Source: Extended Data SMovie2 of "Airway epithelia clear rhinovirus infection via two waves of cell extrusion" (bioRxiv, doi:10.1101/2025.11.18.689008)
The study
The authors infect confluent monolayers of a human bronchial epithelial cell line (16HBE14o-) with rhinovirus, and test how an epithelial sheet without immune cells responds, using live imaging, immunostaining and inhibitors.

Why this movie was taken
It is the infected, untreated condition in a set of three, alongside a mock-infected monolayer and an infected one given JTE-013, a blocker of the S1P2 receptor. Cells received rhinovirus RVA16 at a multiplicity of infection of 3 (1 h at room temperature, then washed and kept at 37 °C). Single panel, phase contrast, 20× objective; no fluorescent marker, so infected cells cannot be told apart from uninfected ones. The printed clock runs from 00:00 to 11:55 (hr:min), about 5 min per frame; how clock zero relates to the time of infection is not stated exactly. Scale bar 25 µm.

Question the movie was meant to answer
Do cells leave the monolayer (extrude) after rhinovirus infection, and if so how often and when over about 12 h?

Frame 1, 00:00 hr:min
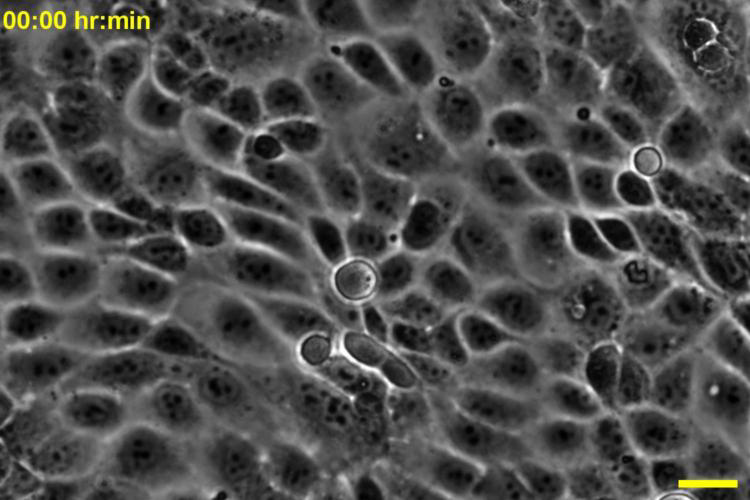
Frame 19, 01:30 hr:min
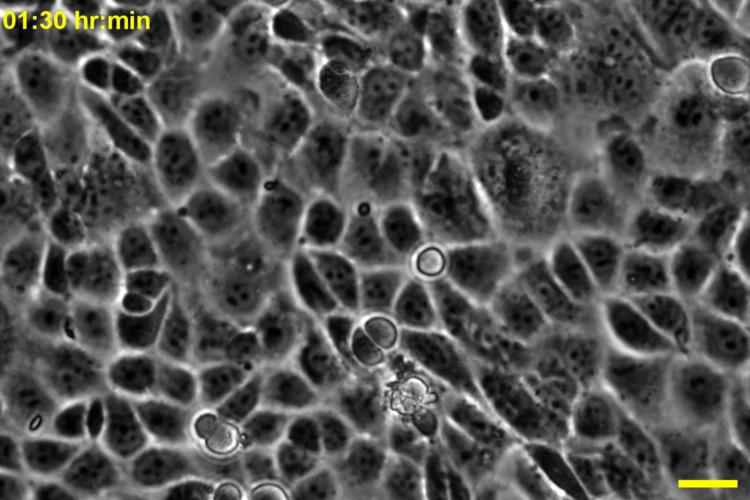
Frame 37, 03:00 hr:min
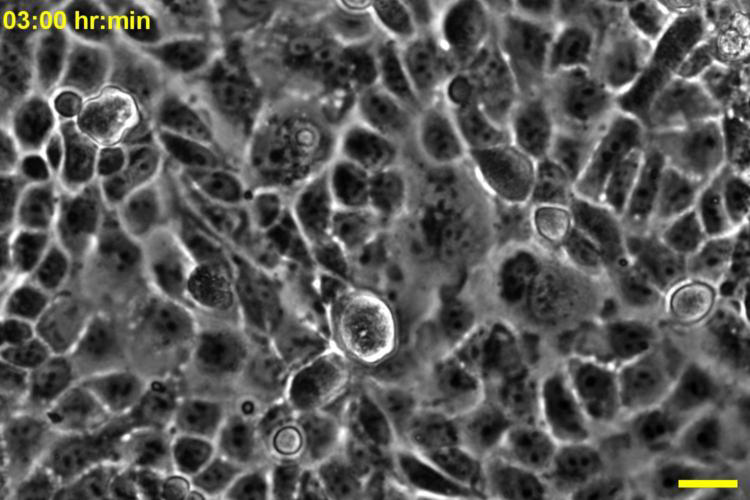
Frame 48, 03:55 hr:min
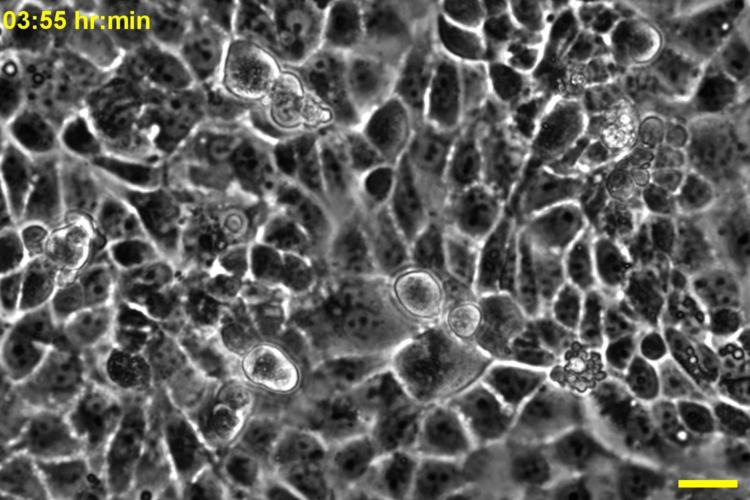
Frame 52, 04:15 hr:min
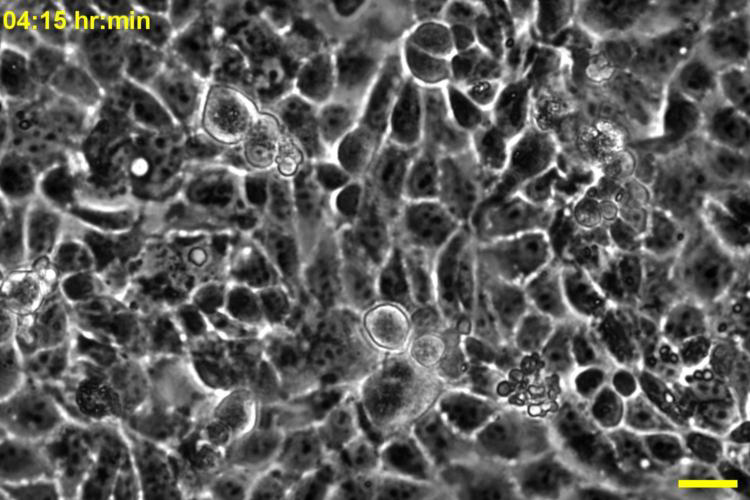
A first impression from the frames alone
A broad cell that held two round inclusions later rounds, splits, rejoins as one sphere and re-spreads. Seen: two bright-edged bodies lie inside one flat cell at 00:00-00:20 and fade by about 00:40. What appears to be the same cell domes by 02:40, splits into lobes at about 03:40, is one bright sphere at 03:55, and lies flat again by 04:45. Established: in other epithelial and tumour cells, an engulfed (entotic) cell can obstruct cytokinesis of its host and leave it polyploid or binucleate, and polyploid cells often divide in a multipolar way. Inference: inclusion uptake and digestion, then failed cytokinesis, could be one sequence in one cell. If so, cell-in-cell uptake would be a third fate for departing cells, beside extrusion and death, and a source of the very broad cells here. It is a single case, and the inclusions could be vacuoles.

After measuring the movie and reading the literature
A broad inclusion-bearing cell divides, then partly rejoins
In one unlabelled case, a very broad airway cell with two round bodies inside it rounded up and broke into several pieces; only part of it (roughly a third to a half by rough volume) came together again as a ball, which flattened over or around two small round bodies, resembling irregular divisions and cell-in-cell events already described elsewhere.

This is one unlabelled cell in one of three movies. Whether it was in mitosis, whether its pieces are all its own, and whether bodies lay inside it cannot be tested without DNA and membrane markers.

A very broad cell near the upper right of the infected sheet starts with two round bodies inside its outline, rimmed by bright crescents. The first reader proposed that it took up two cells, digested them, then failed to divide.

The identity holds. Drift is smooth, and the cell can be followed with the same neighbours from the first frame to the bright round cell. The rims vanish by about 00:45. Digestion is a step too far: two dark discs stay until about 01:25, which may be inner cells, or nuclei whose surrounding vacuoles collapsed.

The division differs from the description. The round cell is about 27-28 um across. At 03:20-03:30 two dark centres lie either side of a line, and by 03:40 there are a bright two-lobed body, dark bodies at upper left and two round bodies at lower left. The bright lobes merge, but the result has about 0.29-0.42 of the mother's estimated volume, up to 0.56 while still lobed. That estimate is rough: it falls by a third while nothing is seen to leave. I read the event as an irregular, probably multipolar, division with one furrow regressing. Against this, no metaphase plate is seen, the texture is bleb-like, and some pieces could be neighbours uncovered as the dome shrank.

The merged sphere then flattens beside or over the two lower-left bodies, and the re-spread cell again shows a ringed body and a crescent-rimmed one. This could be a daughter closing round its sisters, or mere overlap; it leaves the field minutes later.

Inclusions as a cause are not supported. Of two inclusion-bearing broad cells noted, one rounds and one stays flat for about three hours; two broad cells without large inclusions also contract or dome, outcome unseen. In mock, a sphere gives a two-lobed pair and an apparent third body, and the pair nearly fuses before separating (by eye). The full sequence was found in neither other movie.

The preprint uses these movies to count extrusion (Fig. 2f) and does not describe such events in the passages and figures examined. Entosis during or just after mitosis, including daughters engulfing each other, is published in 16HBE cells after Cdc42 loss; engulfed cells causing tripolar divisions are published elsewhere. What remains new is a single example.

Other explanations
1. Inclusions obstruct cytokinesis (the first reader's reading). About 10%. For: same cell; published for engulfed cells. Against: no inclusion seen at the furrow, much of the mother separates, and the counts above show no association.
2. Aborted extrusion or blebbing of a non-mitotic cell that settles back. About 20%. For: bright, granular and blebbed at frames 40-44 in an extruding sheet; no metaphase plate seen. Against: two centres, a dividing line, several lasting pieces.
3. Pieces at frame 45 are neighbours uncovered as the dome shrinks; the sphere is the whole cell. About 13%. For: abrupt 5-min change, and the sphere's volume estimate drifts by a third with no visible loss, so volume cannot exclude it firmly. Against: half or more of the estimated volume would have to go while the cell still re-spreads.
4. Drift, splice or focus artefact. About 2%: drift is smooth and neighbours continuous.
On the bodies only (a separate question): vacuoles or gaps around two nuclei, or cells above or below the sheet, cannot be told from engulfed cells in one phase plane.

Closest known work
NEAREST, OPENED: PMC5505699 (Durgan 2017, passages). Same 16HBE line name, adherent culture: after Cdc42 depletion cells enter neighbours during or just after mitosis, and one daughter can invade the other (Video 3, 'daughters engulf each other'). Differs: Cdc42 depleted, no virus; a broad, already inclusion-bearing mother is not in the passages read.
OPENED: PMC6076230 (Mackay 2018, passages): engulfed cells disturb host division, giving multinucleation and tripolar mitoses with viable daughters. Same: the mechanism the first reader proposed. Differs: A431 cells, labelled, p53 compared.
ABSTRACT ONLY: PMC9816111 (cell-in-cell with cytokinesis defects in Pals1 mutant mice); PMC6721694 (heat-induced polyploidy and multipolar divisions); PMC5355243 (binucleate bronchial epithelial cells dividing in multipolar way after asbestos).
LEFT AS NEW: one unlabelled example, in a rhinovirus-exposed sheet, of an inclusion-bearing broad cell whose re-spread part again appears to hold two bodies. One search for rhinovirus with cell-in-cell found no paper joining them.

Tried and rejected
Inclusion brightness in a moving box: uneven before the fade and contaminated by borders after frame 11; supporting only. First automatic outlines gave unstable mother volumes (9,933-17,860 um3) and sphere volumes 3,371-4,563 um3, ratio 0.19-0.46; replaced by outlines checked by overlay. The same outline failed on the mock cell (wrong centres in the overlay), so mock numbers are discarded and mock is by eye only. Large bright vacuoles in the JTE-013 movie look fluid-like and were not counted as repeats. No systematic count of inclusion-bearing, broad or multipolar cells was made; the 1 of 2 and 2 inclusion-free cells are those noted while viewing.

